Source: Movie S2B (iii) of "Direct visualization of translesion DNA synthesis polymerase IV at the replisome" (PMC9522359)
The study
The authors rebuild the E. coli replication machinery (replisome) from purified proteins in a flow cell, watch single DNA molecules being copied by TIRF microscopy, and test what the translesion polymerase Pol IV does to replication. No cells are filmed.

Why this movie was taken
It is one of a series of single molecules at different Pol IV doses (0 to 300 nM); this one is probably 100 nM. A tailed circular template is anchored to the glass. Replisomes are assembled with Pol IV and one nucleotide missing, unbound protein is washed out, and replication is started under buffer flow with all nucleotides and no free Pol IV. SYTOX Orange stains double-stranded DNA (white in this single grey panel); Pol IV itself is not visible. The printed clock runs from 0.0 to 357.5, apparently seconds, about 1.1 s per frame. Scale bar (top right) 5 µm, equal to 17.5 kb of double-stranded DNA.

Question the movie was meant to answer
How does the stained DNA of this molecule change over time, and at what rate, when Pol IV was present during assembly?

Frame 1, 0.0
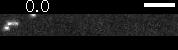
The system is a rebuilt *E. coli* replisome on a rolling-circle template. DnaB helicase encircles the displaced strand and unwinds the circle, while Pol III holoenzyme, tethered by its β clamp, extends the leading strand around it. The displaced strand becomes an ever longer tail, coated by SSB, primed by DnaG primase and filled in as Okazaki fragments. Because the tail is tethered to the glass and SYTOX Orange marks duplex, growth of the stained tail under flow reports leading- and lagging-strand synthesis together; unfilled single strand would stay largely dark.

Pol IV, a slow Y-family polymerase, also binds the β clamp and in other work can displace Pol III and slow forks. Here it was present only during assembly, so any effect must come from Pol IV retained at the fork or from what it did before the wash.

At clock 0.0 the molecule is short: a stretched segment of about 1.7 µm, roughly 6 kb, with a bright spot beside its upstream end that may be the anchor region or a neighbouring DNA. This duplex is probably template plus perhaps some early product. One frame cannot show whether the fork is moving. The DNA cut off at the panel edge is probably another molecule.

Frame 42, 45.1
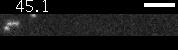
The fork has made no detectable new tail in these first 45 s. The stained duplex still ends about where it began: its downstream tip shifts by no more than the blur and frame-to-frame flicker, perhaps 0.2 µm. That limits net growth to roughly 0.7 kb, or about 15 bp/s. In other work, Pol III replisomes of this kind run at several hundred bp/s, which would have added many micrometres by now.

The replisome is therefore probably not yet started, paused, or very slow. Pol IV kept on the β clamp since assembly could hold Pol III off the primer end, but nucleotides still arriving in the flow cell, or an incomplete replisome, would look the same. Unwinding without lagging-strand filling would also leave largely dark single strand, so it is not strictly excluded.

The DNA looks dimmer and more diffuse at 45.1, but the neighbouring molecule fades too, so this is more likely focus or dye than duplex loss.

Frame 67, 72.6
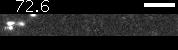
The replisome now appears to be running: this molecule's downstream end moves away from the anchor. The stained end hardly shifts until about clock 59, then steps outward at 63.8, 68.2 and 72.6, gaining about 0.7–0.8 µm, or 2.5–3 kb. That is roughly 200–230 bp/s since clock 59, a rough value because the edge spreads in the last frame. All DNA and the empty background brighten together at the end, so the added intensity comes from the imaging and is not evidence of synthesis. The DNA at the panel edge stays in place, so the stage has not drifted.

The compact tip is probably the template circle carrying the fork, pushed downstream as DnaB and the leading-strand polymerase lengthen the tail. The fainter stretch behind it could be thin, extended duplex or lagging strand still being filled.

A permanent block is now unlikely; a late start fits better. Retained Pol IV or slow nucleotide arrival could explain the delay. The spot beside the anchor shifts downstream by more than half a micrometre within the last couple of seconds, too fast for synthesis alone, so it is probably a separate molecule taking up slack in the flow. The followed molecule's own anchor stays put, so its gain is not slack.

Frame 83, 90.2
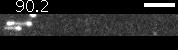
The replisome is now in sustained synthesis, with DnaB and the leading-strand polymerase adding tail without a clear stop, though the pace falls. The bright tip, probably the template circle with its fork, moves about 1.2 µm further from the anchor, or roughly 4 kb in 17.6 s. That averages about 230 bp/s, but it is made of about 350 bp/s until 79 and about 180 bp/s afterwards. The stretch behind the tip lengthens yet stays faintly stained, so lagging-strand filling is probably keeping up, at least in part; small single-stranded gaps would not show. It is dimmer than the tip because flow-stretched duplex puts less DNA in each spot of the image than a compact circle.

The spot beside the anchor is probably a second rolling circle, since it advances about as far on its own faint tail while the anchor and edge DNA stay put. The two molecules start within about 15 s of each other, which favours a shared cause, such as nucleotide arrival, though Pol IV release remains possible.

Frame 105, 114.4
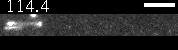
The followed replisome keeps synthesizing, but in a slow–fast–slow pattern. Its compact tip, probably the template circle with the fork, moves about 1.7 µm further from the anchor in 24 s, roughly 6 kb, or 250 bp/s. It makes about 160 bp/s until about clock 98, then about 360 bp/s until 110, and hardly moves from 110 to 114.4. The first two stages differ by more than position error, so the fork's output really varies over some ten seconds; polymerase exchange or uneven lagging-strand filling could do this. The faintly stained tail stays continuous, so filling still broadly keeps pace.

The neighbouring circle has a different fate. Its tip advances until 104.5, gaining about 1.1 µm, and is gone at 105.6. About 30% of that molecule's stain disappears with it in two or three frames and does not return, leaving a shorter, faint tail. The tail therefore probably broke, either from light-induced cleavage of stained DNA or when the fork reached a template nick, and flow carried the circle away. The remnant, without the circle's drag, is also less stretched. One such event says nothing specific about Pol IV.

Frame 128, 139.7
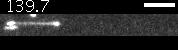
The replisome keeps making tail and now appears faster. The compact tip, probably the template circle with the fork, moves about 2.8 µm further from its fixed anchor in 25 s, or roughly 10 kb. That is about 380 bp/s, compared with about 250 bp/s before. Growth is slower for the first few seconds, then near 365–400 bp/s, with only short hesitations around 128–136 that are near position error.

This is within the several-hundred-bp/s range known for Pol III replisomes, so Pol IV left from assembly is not holding this fork to a slow pace now. The speed-up could be a change in fork state, such as polymerase exchange or Pol IV loss. Alternatively, gap filling or stronger stretching under flow could inflate the apparent rate.

The duplex tail is continuous and about 7.5 µm long (26 kb), so lagging-strand filling broadly keeps pace.

The neighbour's remnant meanwhile draws back toward its anchor by about 0.7 µm and becomes more compact, while its total stain stays the same. No DNA is being lost or made there; the freed tail is probably coiling up or sticking to the glass now that no circle pulls it straight.

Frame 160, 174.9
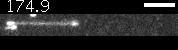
The replisome keeps copying without a visible stop, but more slowly than in the last interval. The compact tip, probably circle plus fork, moves another 2.8–3 µm from the fixed anchor in 35 s. That is about 10 kb, or 280–300 bp/s, and the steps are nearly even throughout.

The roughly 385 bp/s seen before therefore did not last, which weakens the idea of a permanent switch such as Pol IV loss. One fork drifting between about 240 and 390 bp/s is probably ordinary fluctuation, perhaps from polymerase exchange or uneven lagging-strand filling and stretching.

The tail is now about 10 µm (36 kb) and stained along its length, so Okazaki fragment synthesis broadly keeps pace. If the circle is 7–9 kb, as is common in such assays, the fork has lapped it several times, so no lasting Pol IV block is evident. The tip's brief dimming near 157 is probably focus, since it recovers. The neighbour's remnant still does not regrow.

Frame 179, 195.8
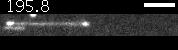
The fork keeps copying, at about the same average pace but in two stages. The compact tip, probably circle plus fork, moves about 1.7 µm further from the fixed anchor in 21 s. That is roughly 6 kb, or 270–300 bp/s. It nearly halts until about 184, at 100 bp/s or less, then advances at nearly 400 bp/s. Polymerase exchange, or a tip that briefly sticks or leaves gaps and then catches up, could produce such a step. The tail, now about 12 µm (42 kb), stays stained throughout, so lagging-strand filling still broadly keeps up.

The neighbouring remnant changes abruptly: between 185.9 and 188.1 its bright compact end disappears and a fainter strand reaches over 1 µm further. Growth of about 4 kb in 2 s is too fast for a replisome, and the molecule's total stain does not change. The same DNA has therefore unfurled, probably coiled or surface-stuck strand released into the flow. Because the stain lost with the tip near 105 has not come back, the compact end was remnant tail rather than the missing circle.

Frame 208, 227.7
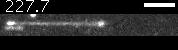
The replisome keeps copying, but its tail grows in a slow phase followed by a fast one. The compact tip, probably circle plus fork, moves about 2.5 µm further from the fixed anchor in 32 s, roughly 9 kb or 280 bp/s. After an early step it nearly halts between about 200 and 213, gaining only about 0.3 µm (about 100 bp/s). It then accelerates to about 450 bp/s.

That contrast exceeds position error. The fork may really have slowed, for instance while a polymerase was exchanged at the β clamp; retained Pol IV could do this but cannot be seen. Alternatively, the fork ran steadily while SSB-coated gaps stayed compact, then filled and stretched, or the circle briefly stuck to the glass. The unchanged overall average suits such catching up.

A narrow weak spot, about a quarter dimmer than the tail around it, is left just behind the tip during the halt, about 12 µm from the anchor, and stays there as the tip moves on. It is probably a small single-stranded gap between Okazaki fragments. Otherwise the tail, about 14.5 µm (51 kb), remains stained, so lagging-strand synthesis still broadly keeps pace. The neighbour's strand does not grow, so no active fork is evident there.

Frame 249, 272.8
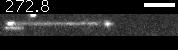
Tail growth drops sharply in this interval, and the strand just behind the fork appears to be left partly unfilled. The compact tip, probably circle plus fork, keeps its fast pace, above 400 bp/s, until about 231. It then gains only about 0.6–0.7 µm in the remaining 42 s, about 65 bp/s, against an average near 280 bp/s before. Total stain rises just as slowly, so duplex is not being hidden in the compact tip.

Meanwhile a weakly stained stretch opens behind the tip, faint by about 250 and roughly half a micrometre long, with about 60% of the usual tail stain, from 260 onward. The neighbour's strand stays clear, so general dimming does not explain it. The weak stretch probably contains SSB-coated single strand, meaning that DnaB keeps unwinding while priming or Okazaki synthesis falls behind. In other single-molecule work SSB-coated strand can condense (PMC4652220), so a good deal of it could hide in a short gap and true fork speed could exceed the apparent rate. Lost primase or lagging-strand polymerase, a real fork slow-down, retained Pol IV, or a tip stuck to the glass could also be involved. Filling in would later restain the gap.

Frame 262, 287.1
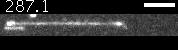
The fork stays nearly stalled until 281.6; then its tip is suddenly freed and tail growth surges. The compact tip, probably circle plus fork, leaps about 0.9 µm within a single 1.1-s frame, by 282.7, and then advances another 0.8 µm by 287.1, about 630 bp/s.

The leap equals 3 kb of duplex in about a second, several times the mean pace of Pol III rolling-circle replisomes elsewhere (about 630 bp/s, PMC6486552). It is therefore probably a mechanical release: a tip stuck to the glass letting go, or compact SSB-coated strand being pulled straight. The weak stretch behind the tip becomes darkest and widest, about 0.8 µm, at just that moment, as expected if little-stained strand was straightened. By 287.1 it has narrowed and regained about half the usual tail stain, so Okazaki synthesis is probably beginning to fill it.

This partial filling supports the single-strand reading and argues against permanent loss of primase or lagging-strand polymerase; a temporary Pol IV effect remains unprovable. Background, neighbour and tail all brighten from 286, so that change is in the imaging. The tail is now about 17.5 µm (61 kb), while the neighbour does not grow.

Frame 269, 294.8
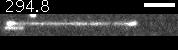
The replisome's tail lengthens in a sustained burst. The compact tip, probably circle plus fork, moves steadily about 2 µm further from the fixed anchor by 294.8. That equals about 7 kb, or roughly 850–900 bp/s, about three times this molecule's usual pace.

Total stain, scaled to the older tail, rises about as much as the tip advances, so new duplex is really appearing rather than compact DNA merely paying out from the tip. A truly fast fork is one explanation. The other is catching up: since 227.7, through slow phase and burst, the tip has gained about 5 µm, or 17–18 kb in 67 s, roughly 260 bp/s, near its earlier pace. DnaB may have kept unwinding while SSB-coated strand accumulated, and delayed Okazaki synthesis is now turning it into longer duplex.

A weakly stained break persists where the dark stretch was. It shifts outward by less than a micrometre, to about 16 µm from the anchor, while the tip draws over 3 µm ahead of it. Most new duplex thus lies between break and tip, with some on the anchor side, as if several Okazaki fragments were closing the backlog and leaving one gap. The tail is now about 19.5 µm (68 kb); the neighbour's strand does not lengthen, so stronger flow is unlikely.

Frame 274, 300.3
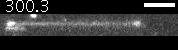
The burst is easing, but the tail still grows faster than this fork's usual pace. The compact tip, probably circle plus fork, had swung out at 294.8 and slips back about 0.3 µm in the next frame. With that swing averaged out, it advances about 0.9–1 µm in these 5.5 s. That is about 3 kb, or roughly 450–650 bp/s, down from nearly 900 bp/s, although so short a stretch leaves a wide error. A gradual decline fits a backlog of SSB-coated strand being used up by delayed Okazaki synthesis, though a fork that is truly slowing would look the same.

The weakly stained break lies about 16 µm from the anchor, now about 4 µm behind the tip. It moves far less than the fork does, so it is probably an SSB-coated gap left between Okazaki fragments, though uneven staining could look similar.

At 300.3 the neighbour's strand fades together with this tail and tip, so focus loss is likelier than duplex loss.

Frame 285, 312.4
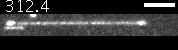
The replisome adds tail quickly for a few more seconds, then abruptly stops adding it. The compact tip, probably circle plus fork, moves about 0.7–0.9 µm further from the fixed anchor by 305.8, roughly 2.5–3 kb at about 500 bp/s; the frames after the blurred start agree with this. It then settles back slightly and wavers within about 0.2 µm until 312.4, with no net growth. The earlier stall was followed by a catch-up, so DnaB may still be unwinding into compact SSB-coated strand. However, no dark stretch opens behind the tip this time, so a fork pause or tip sticking is equally possible.

The tail, now about 21 µm (73 kb), is stained almost throughout. A narrow break about 12.6 µm from the anchor, with little more than half the neighbouring stain, stays in place, as expected for an unfilled gap between Okazaki fragments. The break near 16 µm has regained most of its stain, so it has probably been filled or nearly so. Tail and neighbour brighten together after 300.3, confirming that the dimming was focus; the neighbour still does not lengthen.

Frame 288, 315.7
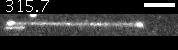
The replisome adds no measurable tail in these 3.3 s, so the pause that began near 305 continues. The compact tip, probably circle plus fork, stays put at first and then slips back about 0.3 µm toward the anchor, the length of roughly 1 kb of duplex.

A polymerase does not shorten its product at such a speed, so this is probably not loss of DNA. The neighbour's strand does not shorten, which argues against weaker flow. Thermal recoil of a 21 µm tether is the simplest explanation. A lagging-strand loop drawn in at the fork could shorten the tail by a similar amount, but the shift is too close to position error to claim that.

No dark stretch opens behind the tip, so there is still no sign of a large single-stranded backlog like the one before the burst. A narrow weak spot remains near 12.6 µm, consistent with an unfilled gap. Whether the fork has paused or stopped for good cannot yet be told.

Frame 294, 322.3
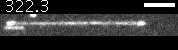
The replisome still adds no clear net tail. The compact tip, probably circle plus fork, recovers about 0.2–0.3 µm within the first few seconds and then wavers around 21 µm (73 kb) from the fixed anchor. Since this only undoes the earlier slip, it supports elastic recoil of the tether rather than new synthesis or DNA loss.

Net growth since about 305 is within position error, so below roughly 60 bp/s over 17 s. At its usual 270 bp/s the fork would have added 4–5 kb, or about 1.3 µm. The fork has therefore probably paused, perhaps from polymerase loss or exchange. A hidden single-stranded backlog is less likely because no dark stretch opens directly behind the tip.

The weak spot near 12.6 µm persists, fitting an unfilled Okazaki gap. Weak stain also returns near 16–17 µm, so that earlier break may not have been filled, though this is close to staining flicker. A permanent stop remains unproven, as does any role for Pol IV.

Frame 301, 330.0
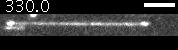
The replisome may be starting to add tail again, so the pause since about 305 was probably not a permanent stop. The compact tip, probably circle plus fork, wavers without net gain until 325.6, then sits about 0.5 µm further from the fixed anchor from 327.8 to 330.0. That equals nearly 2 kb, or about 240 bp/s over the interval, near this fork's usual pace. However, the tip briefly reached almost this position at 323.4 and fell back, so tether fluctuation could explain much of the gain.

No dark stretch opens or fills behind the tip, giving no sign of a burst from a single-stranded backlog. If growth has resumed, a temporary fork pause, perhaps during polymerase exchange, fits best; Pol IV's part remains unknown.

The tail is now about 21.7 µm (76 kb). The narrow break near 12.6 µm persists, while the 16–17 µm weakness is gone again, favouring staining flicker there. The neighbour does not clearly lengthen.

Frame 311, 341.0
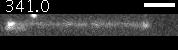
The replisome keeps the tail it gained at 327.8–330.0 but adds no more. The compact tip, probably circle plus fork, reaches about 0.4 µm further from the fixed anchor at 332.2, then falls back and wavers around 21.6 µm (about 76 kb). Net change over these 11 s is within position error, so below roughly 65 bp/s; at its usual 280 bp/s the fork would have added about 3 kb.

The average position, however, stays about 0.6 µm beyond that of 306–326. The break near 12.6 µm and the neighbour's strand have not shifted outward with it, so stronger stretching does not explain the gain. About 2 kb of duplex was therefore probably added, followed by another pause. Since about 305 growth has totalled only those 2 kb, so the fork is mostly paused or very slow, perhaps through polymerase loss or exchange. No dark stretch opens behind the tip, so a large SSB-coated backlog remains unlikely. Pol IV's role stays unknown.

The narrow break persists while focus holds, fitting an unfilled Okazaki gap. At 341.0 tail, tip and neighbour blur together, so this is focus loss rather than duplex loss.

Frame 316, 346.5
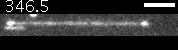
The replisome still makes no further net tail. The compact tip, probably circle plus fork, slips back about 0.3 µm, swings out by about 0.7 µm to 344.3–345.4, then returns to about 21.5 µm (75 kb) from the fixed anchor. The neighbour's strand does not lengthen and shorten with it, so this is probably thermal motion of a long, weakly stretched tether. A polymerase would not add and lose 2 kb within seconds. Between swings the tip still rests about 0.6 µm beyond its 306–326 position, so the small advance near 328 stands.

Over the 41 s since about 305, growth is only about 2 kb, or 50 bp/s, whereas the usual 280 bp/s would have added over 11 kb. No dark stretch opens behind the tip, unlike the earlier slow phase, so the fork itself has probably stopped or nearly so. Loss of Pol III or DnaB is plausible; Pol IV's part cannot be judged. As focus returns, the break near 12.6 µm reappears in place, still fitting an unfilled gap.

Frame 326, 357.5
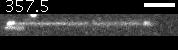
The replisome adds little net tail, and the movie ends with the fork nearly stopped. The compact tip, probably circle plus fork, wavers until 352, moves out by about 0.5 µm at 353.1 and again at 355.3, and ends near 21.8 µm (76 kb) from the fixed anchor. The mean of these last seconds is only about 0.1 µm beyond the preceding mean, which is within the thermal swings, so it does not establish another restart. The tip also becomes dimmer and more diffuse while the anchor stays bright, probably because the tether's free end moves within or away from the TIRF field, not because duplex is lost.

The break near 12.6 µm persists, fitting an Okazaki gap left unfilled.

Overall, this molecule started near 59, made roughly 70 kb of tail by about 306 at an average near 285 bp/s, then only about 2–3 kb more. Pol IV retained from assembly did not prevent long synthesis here. A molecule from the same study copied without Pol IV also starts late, at about 50 s, varies in pace, leaves dark breaks in its tail and ends in a plateau, so none of these features by itself points to Pol IV.

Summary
The replisome copies a template circle that is tethered by its tail. DnaB unwinds the duplex and Pol III extends the leading strand, while primase and lagging-strand polymerase fill in the displaced, SSB-coated strand. SYTOX Orange reports the resulting duplex tail.

The molecule began about 1.7 µm long and did not grow measurably until about 59 s. Its compact tip, probably circle plus fork, then moved away from the fixed anchor at about 290 bp/s on average, in alternating stages of roughly 100–180 and 350–450 bp/s. It reached 7.5 µm by 139.7 and about 14.5 µm by 227.7. From about 231 to 281.6 growth fell to roughly 65 bp/s while a weakly stained stretch opened behind the tip. The tip then leapt 0.9 µm in one frame and surged at about 600–900 bp/s until about 295, easing to about 500 bp/s until 306. The stretch narrowed and regained stain, so delayed lagging-strand filling probably caught up.

After about 306 the tip nearly stopped, near 21–22 µm, apart from a lasting gain of about 0.6 µm near 328. A neighbouring circle was lost near 105; its remnant tail coiled up and then unfurled at about 187 without gaining stain.

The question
The stained tail grew from about 6 kb to about 76–79 kb. After the late start it gained roughly 70 kb by about 306, averaging near 285 bp/s, then only about 2–3 kb more (about 50 bp/s). Frames 0.0, 139.7 and 287.1 show the growth; 315.7 and 357.5 show the near-plateau.

The movie answers clearly how this tail changed, but gives true fork rates only partly, because unfilled strand is dark and can be compact. It does not answer what Pol IV did. Pol IV is invisible, the 100 nM dose is inferred, and this is one molecule. Assembly with Pol IV did not prevent long synthesis. In the study's single-molecule movie without Pol IV, growth also starts late (about 50 s), runs unevenly at about 290–650 bp/s and ends in a plateau, so these features alone do not indicate Pol IV. Its effect on rate needs many molecules at each dose.

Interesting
1. *Transient uncoupling.* The weakly stained stretch, the slow growth and then the burst suggest that DnaB outran lagging-strand filling. Total stain rose slowly in the slow phase and by about as much as the tip advanced in the burst, so new duplex really appeared late. The average across both phases, about 260 bp/s, is near the earlier pace. Moderately confident; the one-frame leap is probably a mechanical release, and a stuck tip or a briefly fast fork remains possible. Test: image labelled SSB with SYTOX, and vary primase.

2. *A gap left behind.* A narrow weak spot, finally near 12.6 µm, appears just behind the tip during the short halt at about 200–213, sharpens after about 290 to about half the surrounding stain, and is still present at 357.5. It does not travel with the fork and could be an unfilled Okazaki gap. In another rolling-circle study, gaps between Okazaki fragments stayed SSB-bound when no free polymerase was available (PMC6486552). The molecule without Pol IV also shows dark breaks, so this need not involve Pol IV. Moderate confidence; uneven staining could mimic it. Test: labelled SSB, or adding polymerase afterwards to see if stain returns.

3. *Two kinds of slowdown.* The final near-stop is about as slow as the earlier slow phase (about 50 against 65 bp/s) but shows no dark stretch behind the tip. The fork itself probably stalled, with one brief resumption near 328, perhaps through Pol III or DnaB loss or damage from illuminated dye. Low confidence in the cause. Test: label Pol III, DnaB and Pol IV, resupply each protein, and vary laser exposure.

